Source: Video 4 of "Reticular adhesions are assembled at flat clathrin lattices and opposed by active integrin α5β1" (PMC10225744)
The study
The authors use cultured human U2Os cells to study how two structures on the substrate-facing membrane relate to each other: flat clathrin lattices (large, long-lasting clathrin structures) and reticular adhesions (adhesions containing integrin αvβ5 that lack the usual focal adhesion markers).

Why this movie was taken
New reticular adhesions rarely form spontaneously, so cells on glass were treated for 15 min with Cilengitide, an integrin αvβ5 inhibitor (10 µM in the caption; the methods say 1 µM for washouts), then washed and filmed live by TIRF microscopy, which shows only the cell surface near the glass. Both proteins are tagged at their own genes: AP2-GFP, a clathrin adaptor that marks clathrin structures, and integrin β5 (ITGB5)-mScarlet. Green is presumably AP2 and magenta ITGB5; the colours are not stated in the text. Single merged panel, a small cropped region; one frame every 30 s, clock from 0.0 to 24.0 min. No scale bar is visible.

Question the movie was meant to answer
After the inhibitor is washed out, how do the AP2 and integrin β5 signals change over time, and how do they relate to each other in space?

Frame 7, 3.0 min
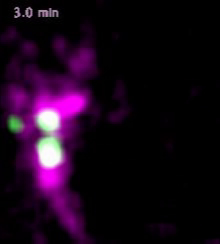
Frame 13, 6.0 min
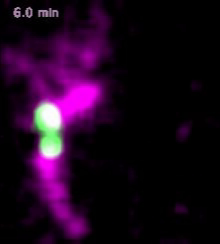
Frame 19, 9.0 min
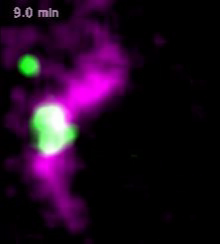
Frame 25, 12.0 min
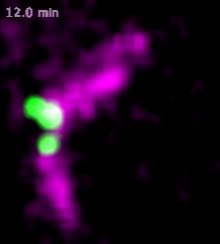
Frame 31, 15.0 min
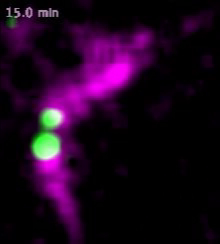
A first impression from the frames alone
The densest ITGB5 patch travels away from the AP2 site; the arm does not simply lengthen. Seen: at 2-3 min the ITGB5 maximum of the upper arm touches the upper AP2 lobe. It then lies progressively farther out at 4.5, 6, 8, 10.5, 12, 13.5 and 16 min, and is nearly fixed from about 18 min. By eye it moves roughly twice the distance between the two AP2 lobes, while the upper lobe stays in place until it is lost, so image drift is unlikely. By 12-16 min the stretch next to AP2 is weaker than the patch beyond it. The notes describe growth by capture, which would lengthen an arm but need not carry its peak outward or thin its base. Inference: the patch may treadmill (capture at the far side, release near the coat), slide under force, or be a cluster made at the coat and then released. In other systems mature focal adhesions slide, but reticular adhesions are described as lacking the usual focal adhesion markers and stress-fibre link, so steady translocation would be unexpected.

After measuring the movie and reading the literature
Integrin arm lengthens, then dims near clathrin
In one filmed adhesion, the integrin strip beside a clathrin spot grows outward and then dims near the clathrin, so its brightest point ends up farther away, but the movie does not show that a single patch travelled there.

The needed tests of movement, unsaturated signal and labelled molecules, cannot be run on this movie, and everything here rests on one arm of one adhesion. The one comparable movie opened shows no repeat (0 of 1).

The reader saw the densest integrin β5 patch travel away from the clathrin site. Its end points are right. The outermost strong maximum of the upper arm lies 31 px from the upper AP2 lobe at 3 min and 93-95 px at 22-24 min, about twice the distance between the lobes. The lobes and lower arm do not shift with it. The stretch beside AP2 falls from 217 to 140 grey levels by 15-18 min, then partly recovers.

Steady travel of one patch is not shown. At 10-12 min the maximum hands over from about 40 to 65-73 px while both maxima are visible, and the inner one is back at 21-24 min. The first reader named such a jump as a refutation. It measures 25-26 px in one minute in 8 of 12 analysis settings and 16-17 px in the other four. None of 300 simulated sliding patches jumps by 20 px; randomly placed fixed clusters behind an advancing front do so in 31% of 281 runs and give both signatures in 16%. The part that advances smoothly is the front.

Several results go the other way. Within a narrow strip the maximum moves 3.2 px/min at 4-10 min, as a moving patch would, although clipping is worst there. My earlier statement that the inner edge stood still was an analysis error and is withdrawn. At 13-20 min the maximum creeps outward in 12 of 12 settings. A moving patch beside a fixed cluster was not simulated. The dimming is not special to the upper arm, since the lower arm near AP2 dims and recovers too. I therefore favour growth with successive clusters at about 60%, and partial sliding at about 25%.

Mechanism is untested. An advancing cell or contact border is inferred from the faint integrin edge moving at the same time. No paxillin was imaged, and αvβ5 streaks like focal adhesions survive cilengitide, so the adhesion type is open.

The source paper plots this same event in Fig. S3C, with a kymograph of the spreading front and the dimming band, and calls it growth from a lattice. The nearest other paper opened reports stable β5 scaffolds outlasting clathrin. What is left is a small undescribed detail in one event.

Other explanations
1. A coherent patch slides or treadmills away from the AP2 site for at least part of the time (about 25%).
For: 63 px net shift; narrow-strip slope 3.2 px/min at 4-10 min; outward creep in 12 of 12 settings at 13-20 min.
Against: hand-over between coexisting maxima; return of the inner maximum; 0 of 300 simple sliding simulations match. The proximal dimming is not specific to the patch leaving, because the lower arm near AP2 dims and recovers in parallel (183, 127, 158).

2. Identity: a focal or mixed αvβ5 adhesion rather than a reticular one (about 30%; compatible with either motion reading).
For: αvβ5 streaks resembling p-Pax focal adhesions remain after 15 min cilengitide (Figs. S2F and S3A); the lower arm is present at time 0; ITGB5 outlasts AP2.
Against: no direct evidence; no paxillin channel.

3. Clipping turns extension into apparent movement (contributes at 3-10 min, about 50%).
For: clipped pixels include the patch; results there depend on strip width.
Against: at 15-18 min base and tip differ in averaged signal largely below clipping.

4. Drift, focus or bleaching as main cause (under 5%).
For: some frames, such as frame 2, are dim.
Against: AP2 lobes and lower arm are steady; total signal does not fall.

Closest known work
- PMC10225744 (opened; source, nearest): same event and kymograph, described as growth from an FCL. Left as new: only the undescribed hand-over of the maximum and the dimming on both arms near AP2, in 1 event.
- PMC10920918 (opened, passages): live αvβ5 adhesions in C2C12 cells; focal adhesions slide by peripheral disassembly and inner elongation while the αvβ5 scaffold stays; clathrin is shorter-lived than β5. Same: β5 outlasts clathrin. Differs: no washout, and no β5 maximum leaving an AP2 site in the passages read.
- PMC9234671 (opened, passages): β5 partitions between focal adhesions and FCLs with tension; no patch movement found.
- PMC6605790: tried, not in the open collection.
- PMC8007706 (search abstract only): inward-sliding focal adhesions with mutant β3 integrin.

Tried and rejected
- Inner edge "0.0 px/min" at 4-10 min: withdrawn, pinned at the window limit; the rerun gives no stable value.
- Brightest-pixel tracking: unstable from clipping and hopping between maxima.
- Texture cross-correlation: the fixed-cluster simulation also gives positive shifts, so uninformative.
- Hand-placed simulation: partly circular; supplemented by randomly placed clusters. The first run failed on a filter argument.
- "Redistribution from base to tip": not kept as a claim, because the lower arm near AP2 dims and recovers too.
- Drift and bleaching as main cause.
- Video 3 as a repeat: crop too tight, AP2 merges.

